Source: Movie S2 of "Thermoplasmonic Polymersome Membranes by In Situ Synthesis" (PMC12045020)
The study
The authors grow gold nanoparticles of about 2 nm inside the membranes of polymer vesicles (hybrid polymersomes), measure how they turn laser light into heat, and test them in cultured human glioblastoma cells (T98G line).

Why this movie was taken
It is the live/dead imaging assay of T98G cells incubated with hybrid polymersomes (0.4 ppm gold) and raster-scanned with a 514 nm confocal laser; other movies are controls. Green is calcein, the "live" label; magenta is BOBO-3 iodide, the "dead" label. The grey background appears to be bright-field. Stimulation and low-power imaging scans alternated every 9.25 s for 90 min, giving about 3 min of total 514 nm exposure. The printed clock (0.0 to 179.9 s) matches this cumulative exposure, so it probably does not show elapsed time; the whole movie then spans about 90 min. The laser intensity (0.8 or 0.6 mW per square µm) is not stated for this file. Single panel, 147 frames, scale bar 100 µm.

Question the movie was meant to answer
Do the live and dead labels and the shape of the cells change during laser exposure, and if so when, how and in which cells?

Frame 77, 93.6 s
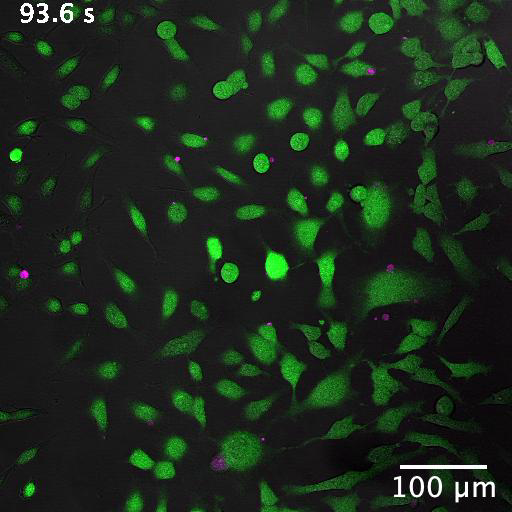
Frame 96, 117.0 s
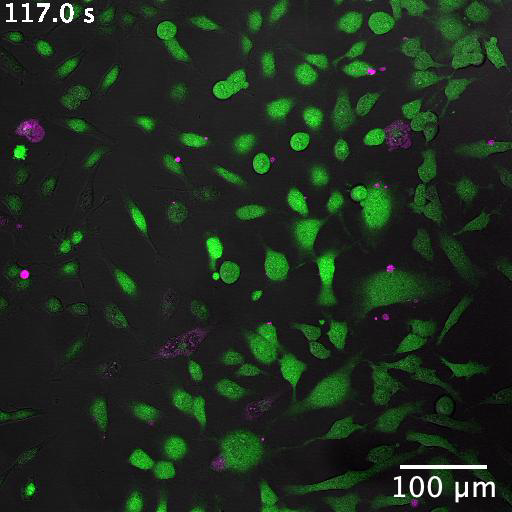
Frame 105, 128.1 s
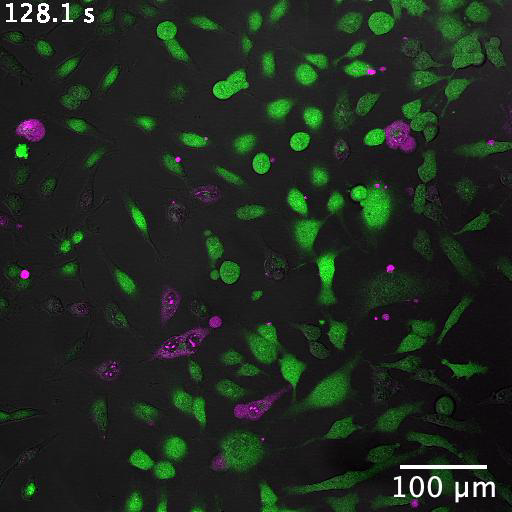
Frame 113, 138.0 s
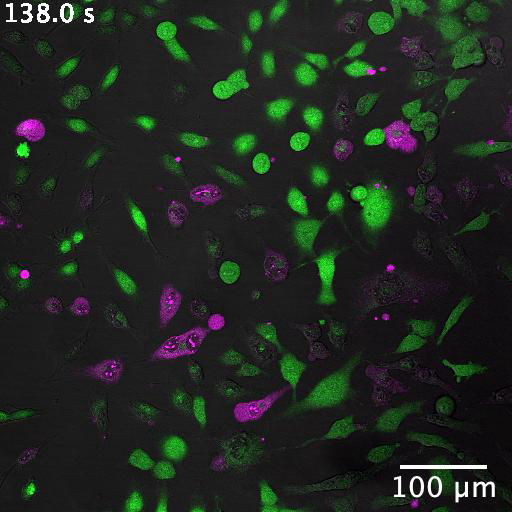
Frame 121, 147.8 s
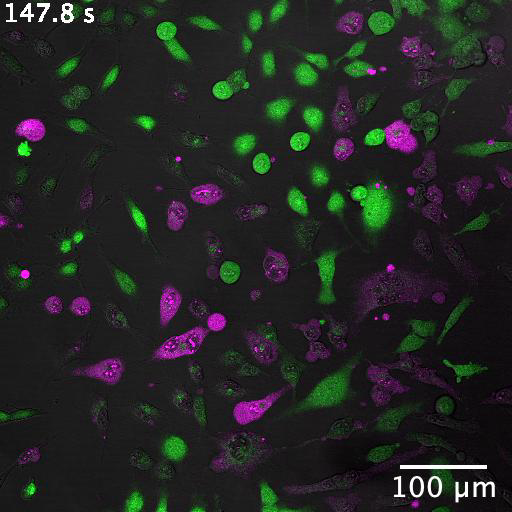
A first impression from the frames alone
A sealed calcein bleb appears to become the later BOBO-3 balloon. Seen: a small calcein-filled bleb appears by about frame 77 while the cell is bright, enlarges, drains along with the cell by about frame 109, then takes up BOBO-3 at the same place and goes on enlarging. This weakens my summary's division into two kinds of bleb: here one bleb seems to pass from the sealed to the leaky state. Inference: cortical detachment before failure may set the site where the lytic balloon later swells.

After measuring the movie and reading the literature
Some sealed blebs become leaky death balloons
In 3 of about 18 balloon-forming tumour cells examined, a small bubble that formed before the cell leaked stayed in place, emptied, filled with the death dye and swelled, while the other balloons showed no such forerunner.

First, what was not tested. No chance test was made of whether balloons grow at early bleb sites more than expected, and no cortex or membrane marker exists here. The causal part of the finding (early detachment sets the balloon site) is untested, and the counts limit it: 3 of about 18 balloon-forming cells had an early bleb at the site, and 3 of 5 early blebs followed through failure became balloons.

The observation itself is real. In the index cell a calcein-filled bleb appears at the tip of the tail at frames 74-76, a little before the stated 77. It widens from about 4 to 7 µm by frame 96, then empties with the body: half gone at frame 106 in the bleb, 105 in the body. Every frame from 105 to 120 shows one grey outline in place, going green, colourless, magenta. It reaches about 17 µm at frame 126, then stops widening and partly merges with the body, so growth does not continue to frame 147. The field is still and the round neighbour stays green.

A cell at the upper right and a thin cell at the lower right show the same order of events, the second by eye only. In the upper right cell body calcein was already drifting down, so 'sealed' is less certain there.

Evidence against a general rule: about 15 balloons arose after draining at sites without a bleb in the sampled frames. The index cell's second bleb faded. In cell D the bleb emptied later than its body, and the main balloon grew elsewhere. The thin cell made a second balloon away from its first bleb. In the pristine-polymersome control, sampled blebs did not balloon, and two lost green or turned pinkish beside cells that stayed green, so a bleb's colour change need not mean that its cell has failed.

Figure 4 and Figure S18 show end states; S18 marks blebbing and 'leakage of cytosolic genetic material' as separate classes. No conversion was found in the text passages or the SI. The general process is known: blebs of detached membrane become dye-permeable without having to rupture (PMC3513597). What is left is a small new case in plasmonic heating, and a caution for this movie: in 3 cells a green bleb and a magenta balloon were stages of one structure, so an end-point picture alone may not separate the two classes. Deciding more needs a membrane marker, LifeAct, and every bleb followed at full rate.

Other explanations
1. First bleb retracts or detaches and a separate balloon forms in the same place: about 5% for cell A; full-rate frames show one persistent outline; cell C agrees at every second frame or so. 2. A separate vesicle, or a body from the round neighbour, lying against the cell: about 5%; it drains in step with the oblong cell while the round neighbour stays green, and later joins the oblong body. 3. No causal link: blebs and balloons both favour weak places such as process tips: about 40% against the causal reading, not excluded, because no chance test was made and most balloons have no forerunner. This rival does not dispute the continuity seen in 3 cells. 4. Bleaching, focus or chroma compression creating the colour switch: below 5%; the grey outline persists, neighbours keep their colours and the field is still, but chroma blocks several pixels wide make onset times uncertain. 5. Gas bubble as in UV/cold 'bubbling death' (PMC4480731, abstract only): unlikely; this bleb starts full of calcein, at a tail tip, and later stains with BOBO-3.

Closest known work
Nearest opened: PMC3513597 (review on TRPM4 and oncosis). In ATP-depleted cells, membrane detached from the cytoskeleton blebs under intracellular pressure while still 'intact', then becomes permeable first to propidium iodide and later to larger molecules; blebs need not rupture to begin exchange. Same: blebs precede dye entry and need not burst. Different: energy depletion, not plasmonic heating; the passages read do not follow one bleb through calcein loss, dye entry and growth, or count forerunners. Left as new: only that 3-cell sequence in plasmonic heating, and the count of balloons with and without forerunners. Other opened: PMC9754625, ballooning of pyroptotic macrophages when NINJ1 rupture is suppressed; PMC12401683, apoptotic bodies and their NINJ1-linked lysis. Abstracts only: PMC8293990, swelling and blebbing in pyroptotic astrocytes; PMC3720895, pulsed-field permeabilisation, water uptake, rupture; PMC4480731, bubbling death. No paper found reports this conversion in plasmonic heating; the search covered open papers by title and abstract only.

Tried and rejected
Disc fitting of the bleb drifted onto the tail and neighbour during drainage; discarded. A first trace used an off-centre disc and poor background; repeated at the right centre. Automatic listing of balloons (24 candidates) included debris and missed the index balloon because the cell's tail had covered the site; used only to choose places to inspect by eye. Strips b3, b4, b5 and b7 were aimed off the balloon and not counted. The count of about 15 balloons without forerunners is by eye, at frames mostly 3-8 apart, so short-lived, very small or hidden blebs could be missed. Not run: chance test of site coincidence; width curves for cells C and E. The body and bleb traces of C, D and A's upper bleb include glow from neighbouring pixels. Cell F's tip bleb (from about f124-126) has no known outcome because its cell drained as the movie ended. The open-neck idea was rejected (see novel_case).

